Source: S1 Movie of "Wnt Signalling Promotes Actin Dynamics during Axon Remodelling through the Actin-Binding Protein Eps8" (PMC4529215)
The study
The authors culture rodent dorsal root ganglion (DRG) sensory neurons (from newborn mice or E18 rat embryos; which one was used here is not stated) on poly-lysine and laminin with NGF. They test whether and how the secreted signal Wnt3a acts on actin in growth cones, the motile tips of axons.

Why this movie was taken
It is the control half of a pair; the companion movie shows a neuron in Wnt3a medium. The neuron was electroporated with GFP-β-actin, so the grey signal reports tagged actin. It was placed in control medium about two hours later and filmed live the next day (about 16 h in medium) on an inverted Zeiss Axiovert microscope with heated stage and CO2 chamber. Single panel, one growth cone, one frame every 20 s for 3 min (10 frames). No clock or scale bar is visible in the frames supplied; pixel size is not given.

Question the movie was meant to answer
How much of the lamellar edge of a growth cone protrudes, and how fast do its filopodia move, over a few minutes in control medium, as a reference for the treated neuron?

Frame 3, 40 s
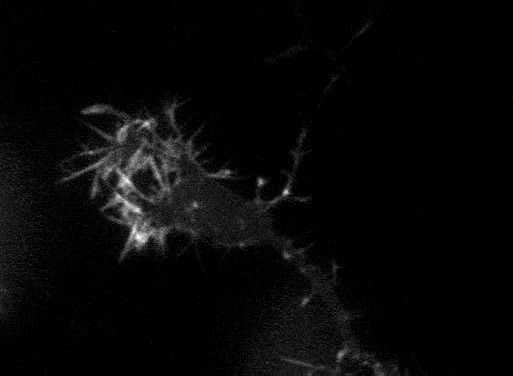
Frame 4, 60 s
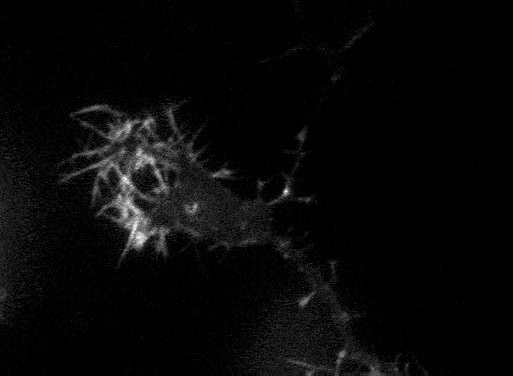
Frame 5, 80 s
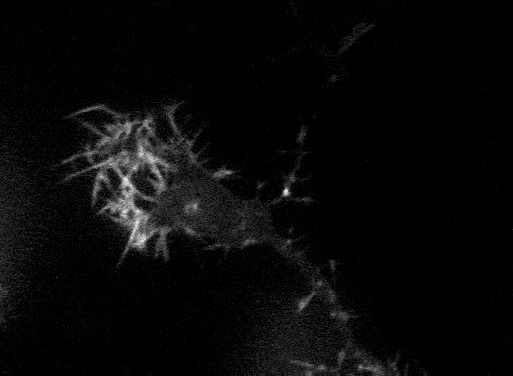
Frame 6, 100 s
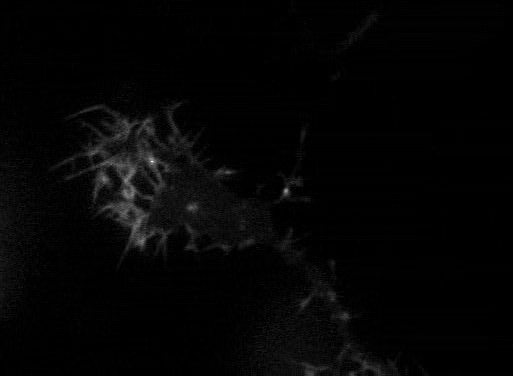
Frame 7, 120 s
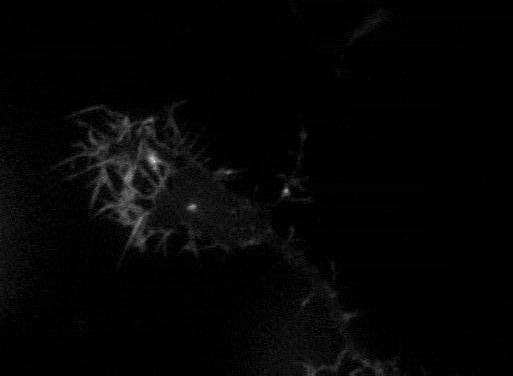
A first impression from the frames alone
A stationary actin structure appears in the central domain, opens into a horseshoe, condenses, and fades within about two minutes. Frames: a spot not evident at 0-20 s appears at 40 s, looks like a horseshoe at 60 s, is compact and strong at 100-120 s, and is joined by a neckward pair at 140 s. All fade by 160-180 s. It stays at nearly the same place while the lobes remodel ahead of it. Known: growth cone central domains are usually poor in filament bundles, and actin can assemble around endocytic vesicles, in dorsal ruffles, or in podosome- or invadopodia-like columns. Inference: the fixed position, partial ring and limited lifetime suggest an anchored assembly site more than a vesicle in transit. Focus changes may explain part of the shape change.

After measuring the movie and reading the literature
Brief actin spot in nerve growth cone centre
In the quiet middle of one crawling nerve tip, a small patch of tagged actin appears at a nearly fixed place, looks like an open ring in two of ten pictures, tightens into a dot and then weakens without fully disappearing; what it is remains untested.

What cannot be settled comes first: no membrane dye, fluid tracer, z-stack or marker exists for this movie, so the nature of the structure is untested. The full sequence is one event, in 1 of 2 movies and 1 of 5 central spots.

Growth cones keep most filamentous actin at the front, and the centre is comparatively poor in it. Here a spot of GFP-actin appears in the centre of a control cone. It is at most faint at 20 s and five-fold above its surroundings at 40 s. Its aperture signal rises from 16 to 326 by 120 s and is 57 at 180 s.

The fade is real but smaller than that suggests. The dot is still about three times the central level at the end, its raw peak excess falls only about 40%, and the central reference brightens meanwhile. The two signal measures also disagree at 140 s.

The shape sequence is present: dot at 40 s, wider and open at 60 and 80 s, compact by 100-120 s. The gap is on top at 60 s and below at 80 s, which the first reader missed. The cavity is weak evidence: a filled-disc simulation is separated by only 1.6 and 1.2 SD, and no closed ring appears. Position holds within about 1-1.5 pixels at 80-140 s, but shifts about 4 pixels between 40 and 60 s. The neckward pair peaks at 140 s, near the variation of one blank aperture.

Whole-field defocus, drift and display dimming do not explain the appearance. Local movement through focus could contribute to the shape.

The Wnt3a movie has two compact dots. One in a side cone is bright at 20-100 s and gone at 120 s; one in the main cone persists. Neither shows a horseshoe. Figure 3 of the paper, the only figure of this experiment, shows similar dots without comment. The text measures edges and filopodia only.

The nearest paper opened reports stationary 0.5-1.25 um vacuoles in frog growth-cone centres, one narrowing and vanishing. Gapped actin coats occur on macropinosomes elsewhere. With an inferred scale, the open form is 0.6-1 um. Actin around a membrane pocket is my best guess, about 45%; a ventral focus (28%) or dorsal ruffle (17%) remains open. A fixed place does not choose between them, so the reader's inference of an anchored site cannot be judged. What is left as new is one actin time course; papers on growth-cone invadosomes and macropinocytosis could not be opened.

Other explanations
1. Anchored ventral focus (podosome/invadosome-like or intrapodium-type), about 28%. For: near-fixed compact dot, similar dots in S2 and Fig 3A. Against: the gap changing side is not expected of a simple column, but that shape evidence is weak. No adhesion marker or TIRF; untested.
2. Small dorsal ruffle or folded filament on the upper surface, about 17%. For: a curved strand could give both open shapes; filopodia collapse on the dorsal surface in PMC3337222. Against: nothing seen travelling in, though 20 s sampling could miss it.
3. Structure moving locally through focus, about 6%. Against: whole-field sharpness is steady. A local z movement is untested.
4. GFP aggregate, local thickening, noise or display effect, about 4%. Against: appearance at z 14-26 with compensation for whole-frame dimming. For: the dot does not fully vanish and the S2 central dot persists; no GFP-only control.

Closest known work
Nearest opened: PMC3337222 (passages). Same: central domain, stationary, 0.5-1.25 um vacuoles with a lumen, one narrowing and disappearing. Differs: Xenopus spinal neurons, membrane and fluid dye, no actin dynamics on those vacuoles. Left as new: one GFP-actin time course with an open phase in a rodent sensory cone, membrane unproven.
PMC8590015 (passages): transient gapped actin coat on new macropinosomes; non-neuronal.
PMC8899016 (passages): transient actin patches form and dissipate along DRG axons; growth cones excluded.
PMC3737352 (passages): PIP3 vesicles in hippocampal growth cones, retrogradely moving, suggestive of macropinocytosis.
PMC9016625 (passages): static tomography; clathrin-coated vesicles only in central domain.
PMC10376711 (opened, no match).
Not testable: growth-cone macropinocytosis paper PMC2748960 and two ids guessed for growth-cone invadosome and intrapodia papers were not in the collection. Those leads from memory may already cover the event.

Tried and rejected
Rejected as sole cause: global drift, whole-field defocus, saturation, dimming of frames 6-7. Not rejected: local z movement, noise contributing to the cavity (disc test 1.2-1.6 SD), aggregate or thickening. Tried and not found: a closed ring in S1; a horseshoe phase in the two S2 dots (by eye and half-max area); a matching actin sequence in ten literature searches. The S2 loop at the lobe edge was not counted because it is peripheral. Withdrawn from my first draft: near-complete fading, since raw peak excess falls only about 40% while the reference brightens.

